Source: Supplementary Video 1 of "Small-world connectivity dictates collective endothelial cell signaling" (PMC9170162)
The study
The authores image Ca2+ in single endothelial cells of intact mesenteric arteries from male Sprague-Dawley rats, cut open and pinned flat, and use network analysis to ask how activity is organised and communicated between cells.

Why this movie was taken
It is part of the basic description of responses to acetylcholine (ACh), made before choosing a concentration for later experiments. Cells are loaded with the Ca2+ dye Cal-520 (brighter when Ca2+ rises). Three columns: 3, 10 and 30 nM ACh, given separately with washing between. Top of each column: raw fluorescence (grey, left) and fractional change F/F0 (colour, right; blue is low, warmer colours higher). Middle: F/F0 traces of the same three randomly selected cells (20 blue, 75 green, 159 orange; bar 1.5 F/F0). Bottom: heat map of all cells, one row per cell (axis to 172), against time. Plots run 0 to 3 min; recording was at 10 Hz. The moment ACh arrives is not marked; the scale bar length is not stated.

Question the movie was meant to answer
How does Ca2+ behave over time in individual cells across the field at each ACh concentration, and how do the three compare?

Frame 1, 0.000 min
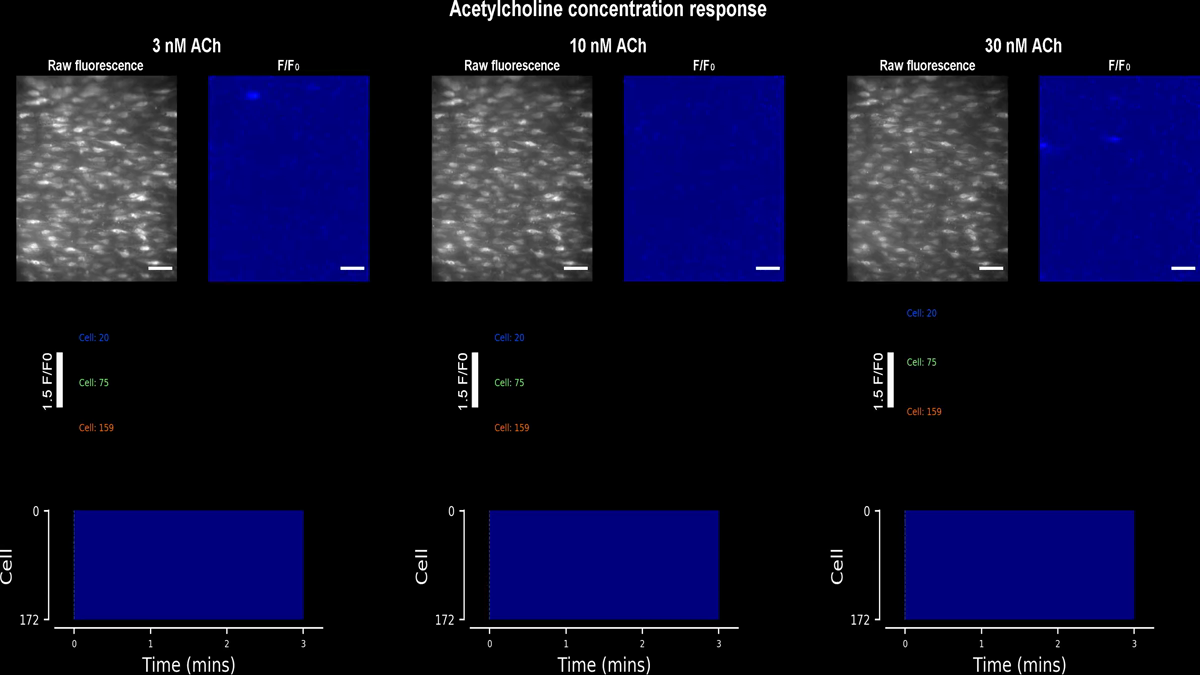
The endothelium of this opened mesenteric artery is essentially at rest, a single sheet of elongated cells lying roughly parallel, presumably along the former direction of blood flow. From other work, ACh binds endothelial M3 muscarinic receptors, which act through Gq and phospholipase C to make IP3. IP3 then opens receptors on the endoplasmic reticulum, and the released Ca2+ can be followed by Ca2+ entry. The rise drives nitric oxide production and opens Ca2+-activated K+ channels, relaxing the underlying smooth muscle. Neighbouring cells can also pass Ca2+ signals on, so a response may reflect both a cell's own receptors and its neighbours; whether gap junctions carry that signal is disputed, and IP3-evoked waves in intact resistance arteries did not depend on them (PMC12243451). Three low ACh concentrations now test how many cells respond, how strongly, and whether they act together.

F/F0 is near baseline almost everywhere, yet one small spot is slightly raised before the 3 nM run and two before the 30 nM run, with none obvious at 10 nM. These are probably spontaneous release events in single cells, which in this endothelium come from internal stores (PMC6341391), although one frame cannot show their time course. Uneven raw Cal-520 brightness between cells is not a map of Ca2+, because dye loading and cell thickness also contribute; F/F0 corrects for this. The traces and heat maps are still empty, so they carry no evidence yet.

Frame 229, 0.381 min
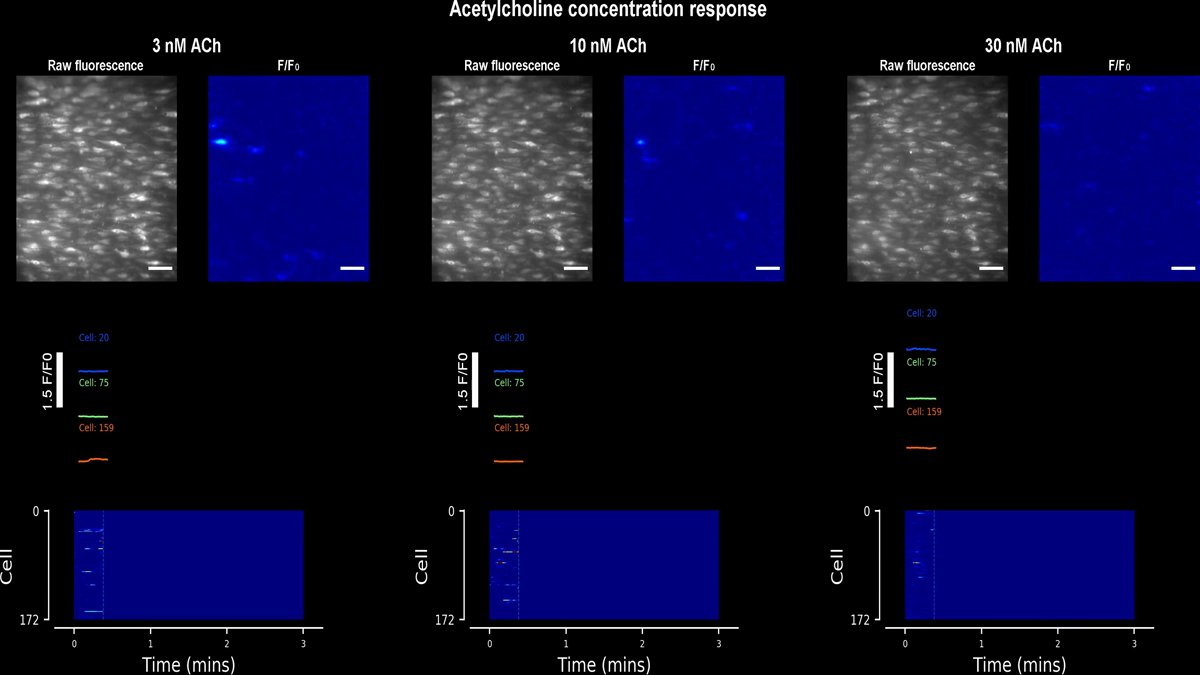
The endothelium is still in its basal state in all three runs: a few cells release Ca2+ briefly and out of step, while most stay at baseline. In the 3 nM run, the cell raised at the start has recovered within about 4 s, and others have fired since. This supports the earlier reading of spontaneous events and extends it to the 10 nM run. The heat maps show short, scattered dashes, some repeating in the same row, so a few cells are more excitable than the rest, perhaps through more basal IP3 or more sensitive IP3 receptors.

Cell 159 in the 3 nM run makes a small, slow, lasting rise, while the other traces are nearly flat. Activity is sparsest at 30 nM, the reverse of a dose response, so ACh has probably not yet taken effect. Several cells near one bright cell are now slightly raised at 3 nM, but whether they are communicating or coincidentally active cannot be told.

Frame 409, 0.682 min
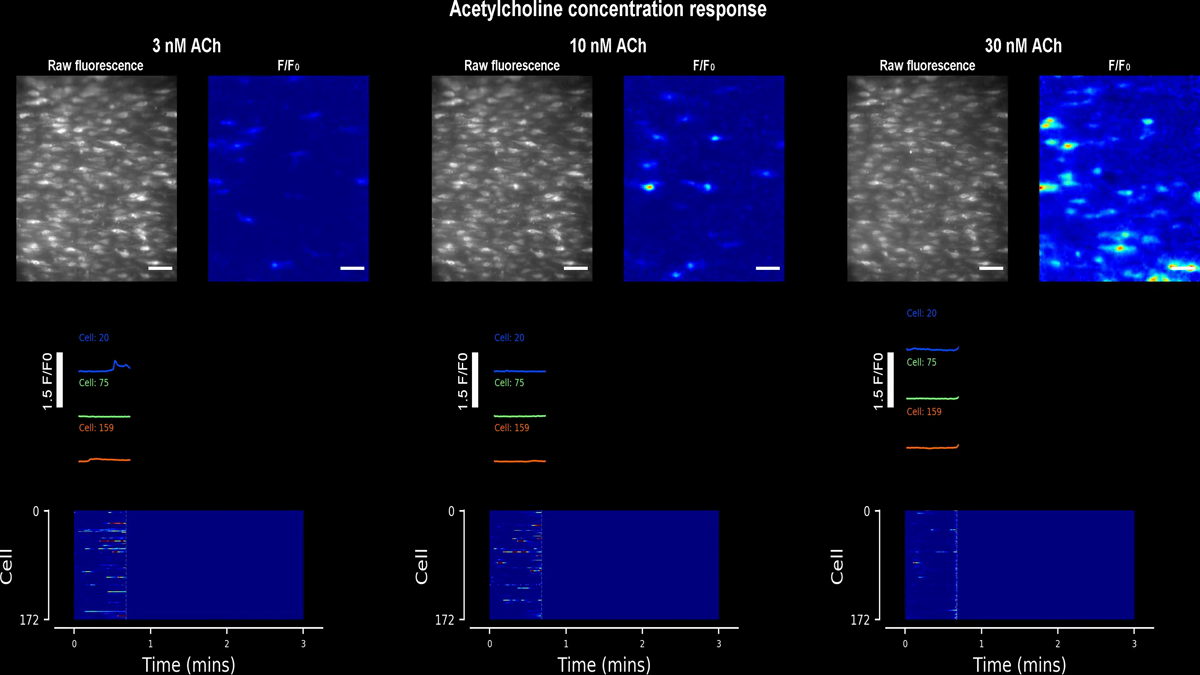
At 30 nM the endothelium has switched from near silence to a recruited response within about 3 s. A handful of cells flickered first, then cells across the whole field rose together, leaving a near-vertical band in the heat map. Cells 20, 75 and 159, which lie far apart in the sheet, all turn upward at its leading edge. ACh has very probably just arrived, driving IP3-mediated release in many cells at once. The rise is uneven: clusters of strongly active cells sit among weakly raised ones, suggesting that sensitivity differs between cells and is shared locally. Cell-to-cell spread could also build such clusters, but no wave from a single origin is resolved. Some of the faint rise between cells may be out-of-focus light.

At 10 nM, several scattered cells brighten at the same moment, from about 0.64 min, and the field signal roughly doubles. If ACh arrives at the same time in each run, these are probably its most sensitive targets, answering with the 30 nM sheet.

At 3 nM there is no such step. Cell 20 spikes near 0.5 min, falls partway and fades slowly, and more heat-map rows became active from about 0.45 min, before the other two runs changed. That timing points to drifting basal activity rather than ACh.

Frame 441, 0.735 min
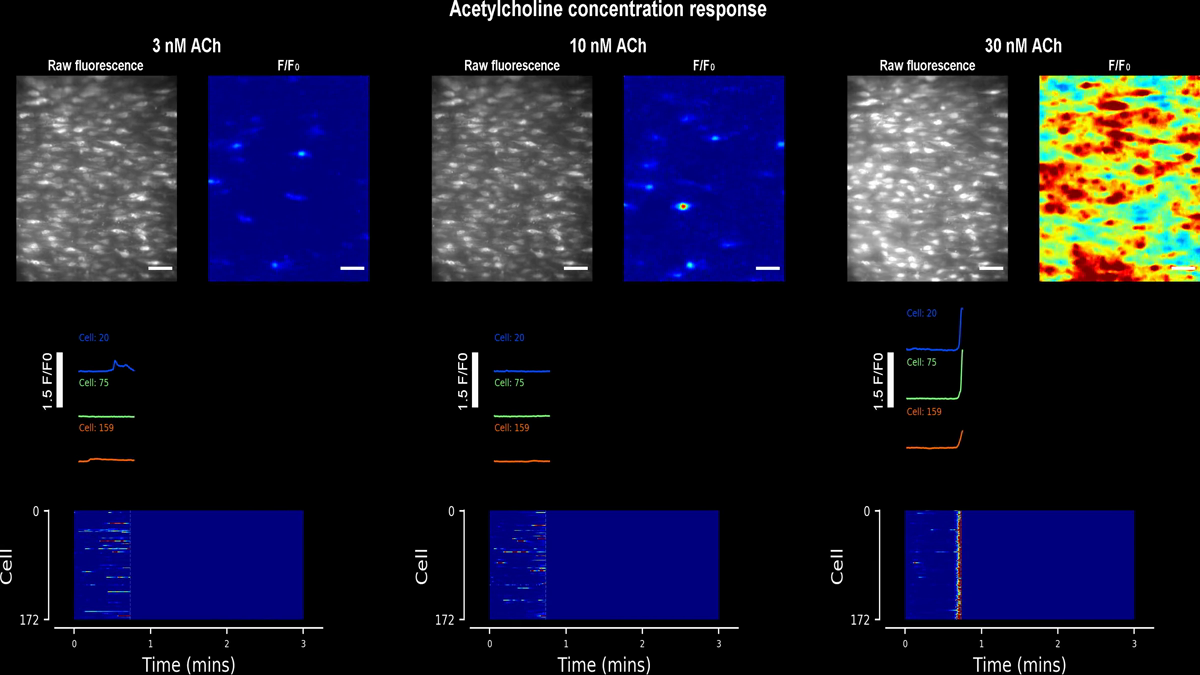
At 30 nM, almost the whole endothelial sheet has now committed to a large Ca2+ rise within about 3 s, but each cell reaches its steep phase at its own time. Cell 20 takes off first and is already levelling near 1.1 F/F0 above baseline. Cell 75 creeps up, then shoots past that about a second later, and cell 159 climbs more slowly to roughly 0.5. A slow foot followed by a steep upstroke suggests IP3 reaching a threshold, after which released Ca2+ probably promotes further release through IP3 receptors. The lags may reflect differing receptor sensitivity.

The early clusters intensify and merge as neighbours join, from several sites rather than one travelling front. About nine in ten cells begin rising within 2 s of one another, neighbours start closer together than chance would give, and one end of the field leads the other by only about a second. That fits ACh reaching nearly all cells at once with local differences in sensitivity; help from neighbours remains possible. Out-of-focus light exaggerates the merging.

At 3 and 10 nM, single cells still switch on individually: one fires strongly at 10 nM while an earlier bright cell fades.

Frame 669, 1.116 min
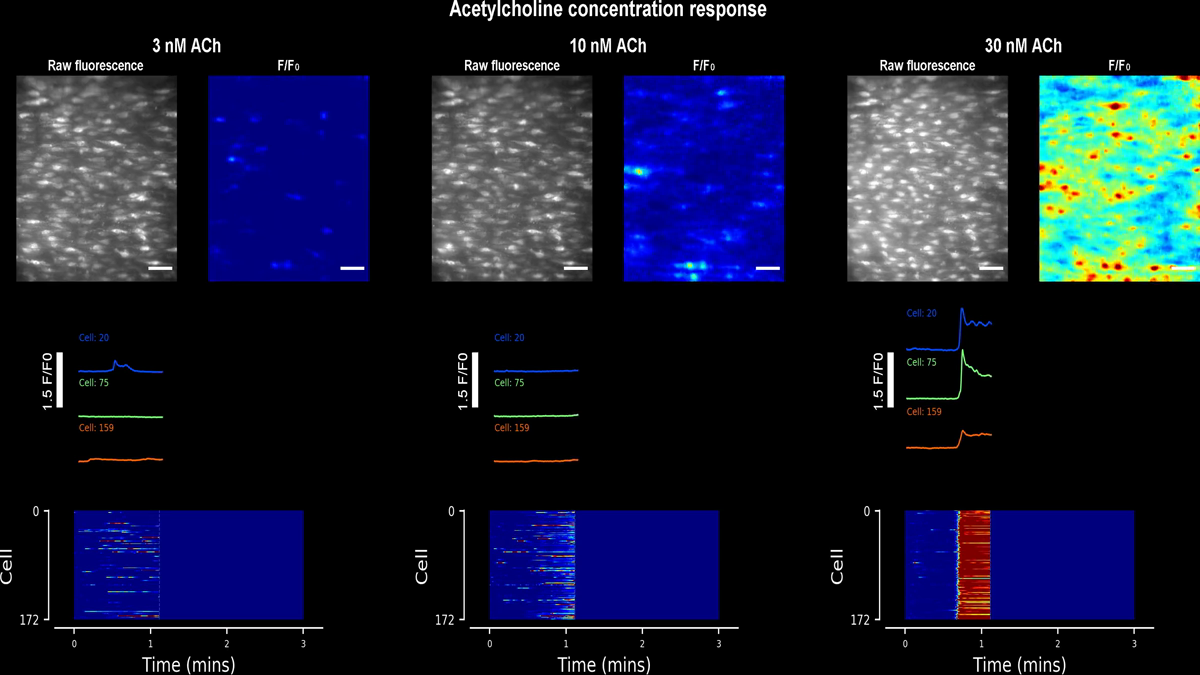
At 30 nM the endothelium has passed its initial Ca2+ peak and settled into a sustained, cell-specific plateau. Cell 20 falls to about two-thirds of its peak, then ripples every 5-8 s. Cell 75 peaks higher but decays to about half, and cell 159 holds a low plateau. The sheet-wide signal weakens by about 30%, leaving scattered strong cells, though nearly every heat-map row stays elevated. The first release was probably curbed by IP3-receptor inactivation, store depletion and Ca2+ pumping. Continued release and Ca2+ entry probably sustain the plateau, but their shares cannot be separated here.

At 10 nM, recruitment is now accelerating. Fewer than a tenth of heat-map rows were active near 0.7 min; more than half are by 1.1 min, many only weakly. One group of neighbours builds around an early active pair of adjacent cells, but across the field newly recruited cells lie no nearer to active ones than chance predicts. ACh is therefore probably bringing scattered cells to threshold one by one, with local spread at most a small addition.

At 3 nM, activity remains sparse and asynchronous, and cell 20 is back at baseline, so ACh has still produced no recognisable change.

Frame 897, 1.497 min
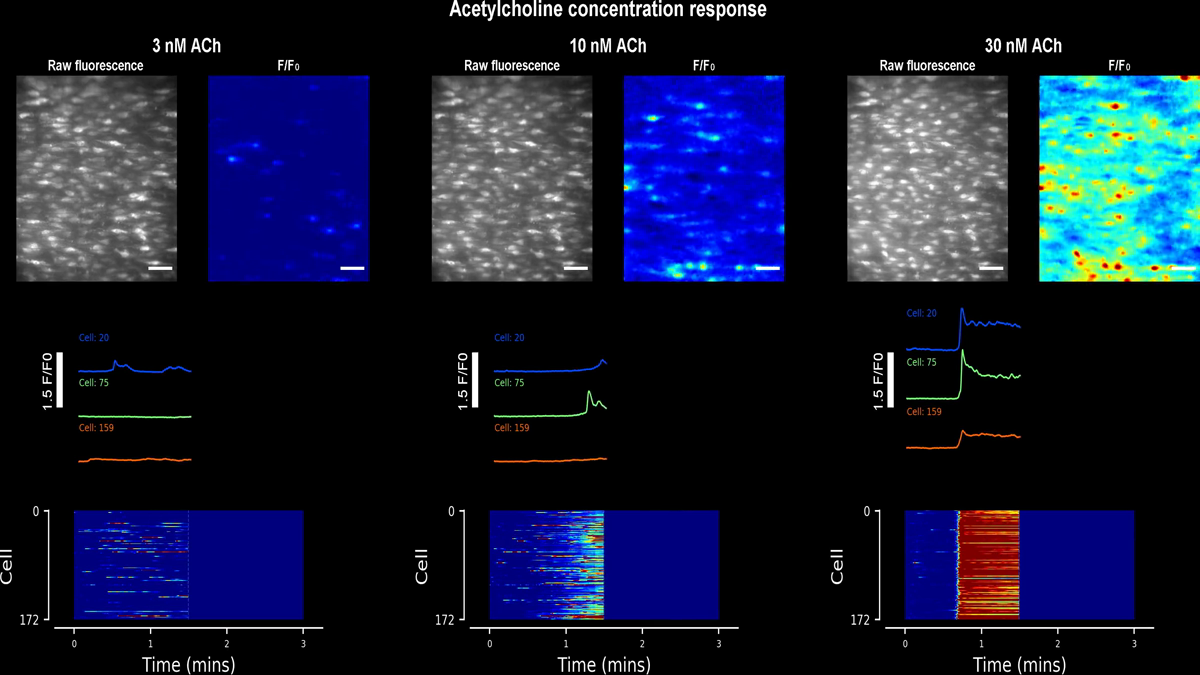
At 10 nM, ACh is recruiting the endothelium cell by cell over tens of seconds, against about 3 s at 30 nM. Cell 75 creeps up, spikes near 1.3 min to roughly half its 30 nM peak, then drops and rebounds. Cell 20 follows about 10 s later with a smaller rise, and cell 159 barely moves. Weaker stimulation probably builds IP3 slowly, so cells reach the release threshold at widely spread times and fall back between releases. Cell 20 led cell 75 at 30 nM but trails it here, so fixed receptor sensitivity alone does not explain my earlier lags; local IP3 level, store filling or neighbour input may contribute. A cluster of nearby cells flares and fades while another persists, without a travelling front.

At 30 nM, the plateau holds with small ripples and a slight decline, so Ca2+ supply nearly balances removal. At 3 nM, activity stays sparse, but single cells can still release strongly: one flares near 1.41 min, brighter than any earlier event in that run, without recruiting its neighbours. Cell 20 makes a second small double rise, which basal release could also explain.

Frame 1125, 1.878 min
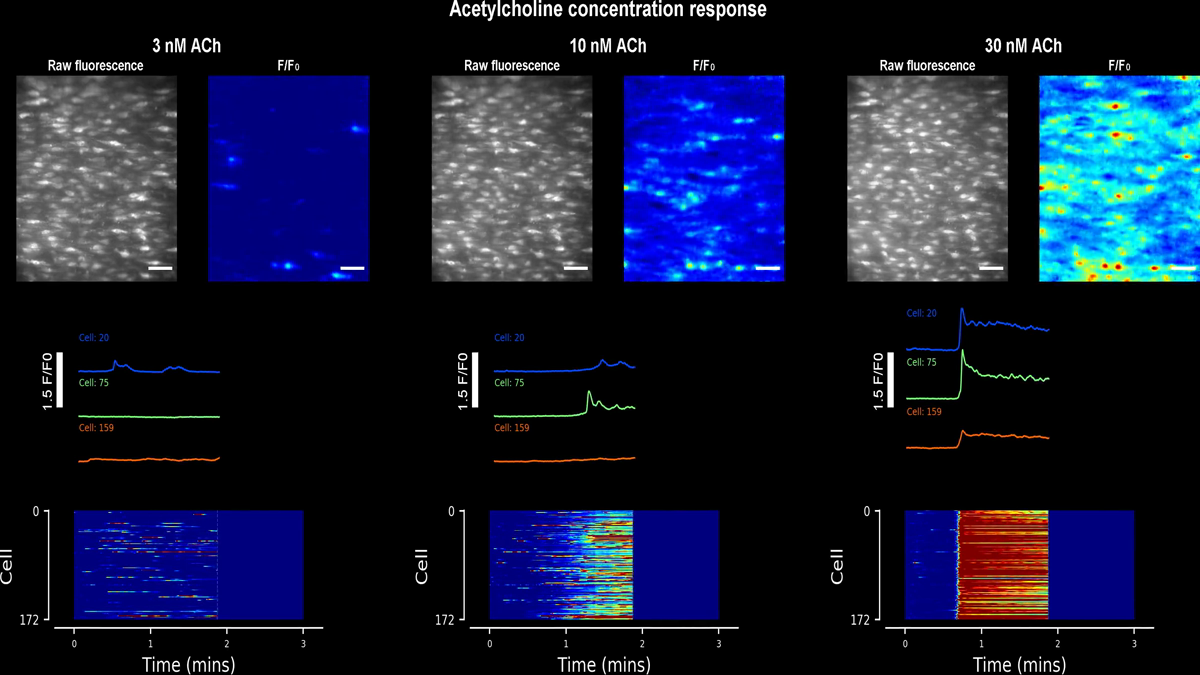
At 10 nM, the endothelium has moved from recruitment into asynchronous, repeated Ca2+ release, and its field-wide signal has peaked near 1.8 min and begun to fall. Most heat-map rows are now active but broken into bursts, and the strongest cells keep changing: one flares near 1.62 min and is dim about 4 s later, while others light up elsewhere. A small group stays raised throughout. Cell 20 makes two rises about 15 s apart, and cell 75 makes progressively smaller ones above its old baseline. Each cell probably cycles through IP3-receptor opening, Ca2+-dependent inhibition and recovery, with stores only partly refilled between releases. Near neighbours share their fluctuations only weakly, and no sheet-wide rhythm or travelling front appears, so any coupling does not synchronise the sheet.

At 30 nM, the plateau sags slowly, with cell 20 near half its peak, so removal now slightly outpaces release and entry, perhaps as receptors desensitise.

At 3 nM, most active cells fire and fade; one flares strongly near 1.69 min without recruiting the field. A cell beside it behaves differently, staying raised with superimposed pulses since about 1.1 min, so even unrecruited tissue contains a persistently active cell.

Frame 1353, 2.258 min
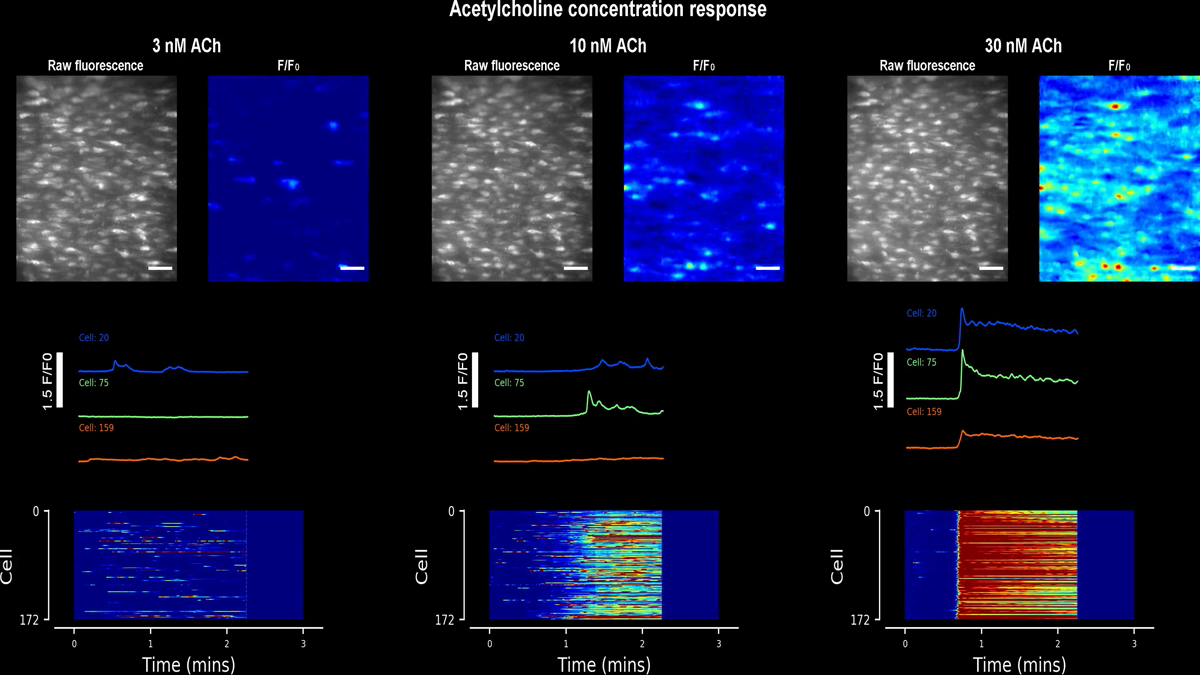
At 10 nM, the endothelium has lost about a third of its field-wide signal since the peak, and repeated Ca2+ release from individual cells now stands out more sharply. One cell flares near 2.00 min, fades, and fires again about 11 s later. Cell 20 spikes a third time near 2.07 min, about 21 s after its previous rise, while cell 75 returns almost to baseline before turning upward. These independent intervals fit local cycles of IP3-receptor release, inhibition and recovery.

An adjacent pair has stayed raised at 10 nM since about 0.8 min, is among the few strongest cells at 30 nM, and is also among the most active at 3 nM. This suggests stable high sensitivity, even though response order can vary.

At 30 nM, the plateau keeps sagging: cell 20 retains a little over two-fifths of its peak rise and cell 75 a little over a third, and more heat-map rows weaken. Desensitisation or partial store depletion could contribute. At 3 nM, a central cell flares twice without recruiting the sheet, and cell 159 makes only two small rises.

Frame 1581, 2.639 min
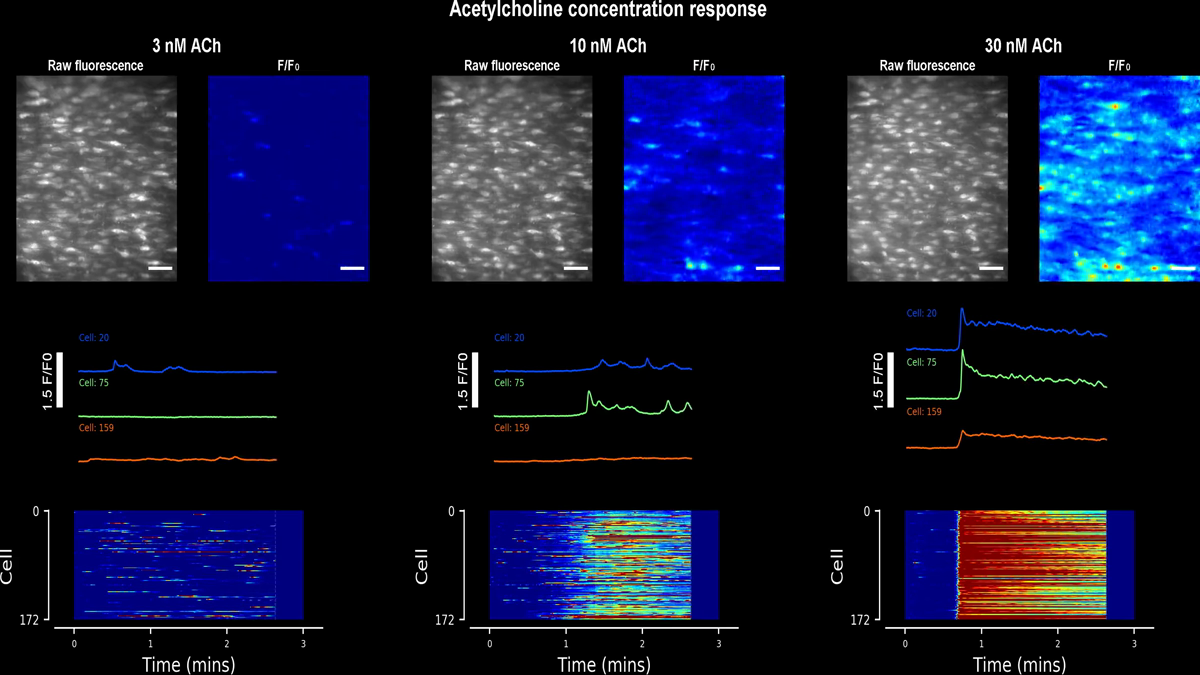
At 10 nM, individual endothelial cells go on repeating Ca2+ release while the field-wide signal keeps falling. Cell 75 spikes near 2.35 min, returns almost to its trough, and spikes again about 15 s later; two spikes are too few to call a rhythm. Both are smaller than its first, as expected if its stores refill only partly. The matching pair of flares in a mid-field cell is cell 75 itself, whose time course that cell follows closely. Cell 20 makes a low, broad rise between the two spikes. Another cell fires strongly near 2.45 min and is dim within 4 s, with no spread to its neighbours. The persistently active pair stays raised, while cell 159 barely responds.

At 30 nM, the plateau declines further. Cell 20 keeps roughly a third of its peak rise and cell 75 about a quarter, whereas cell 159 holds about half. Cells therefore lose signal to different extents, so dye bleaching alone is unlikely; receptor desensitisation and store depletion remain candidates.

At 3 nM, brief flares in a central patch die out and the sheet falls nearly silent, again resembling basal activity.

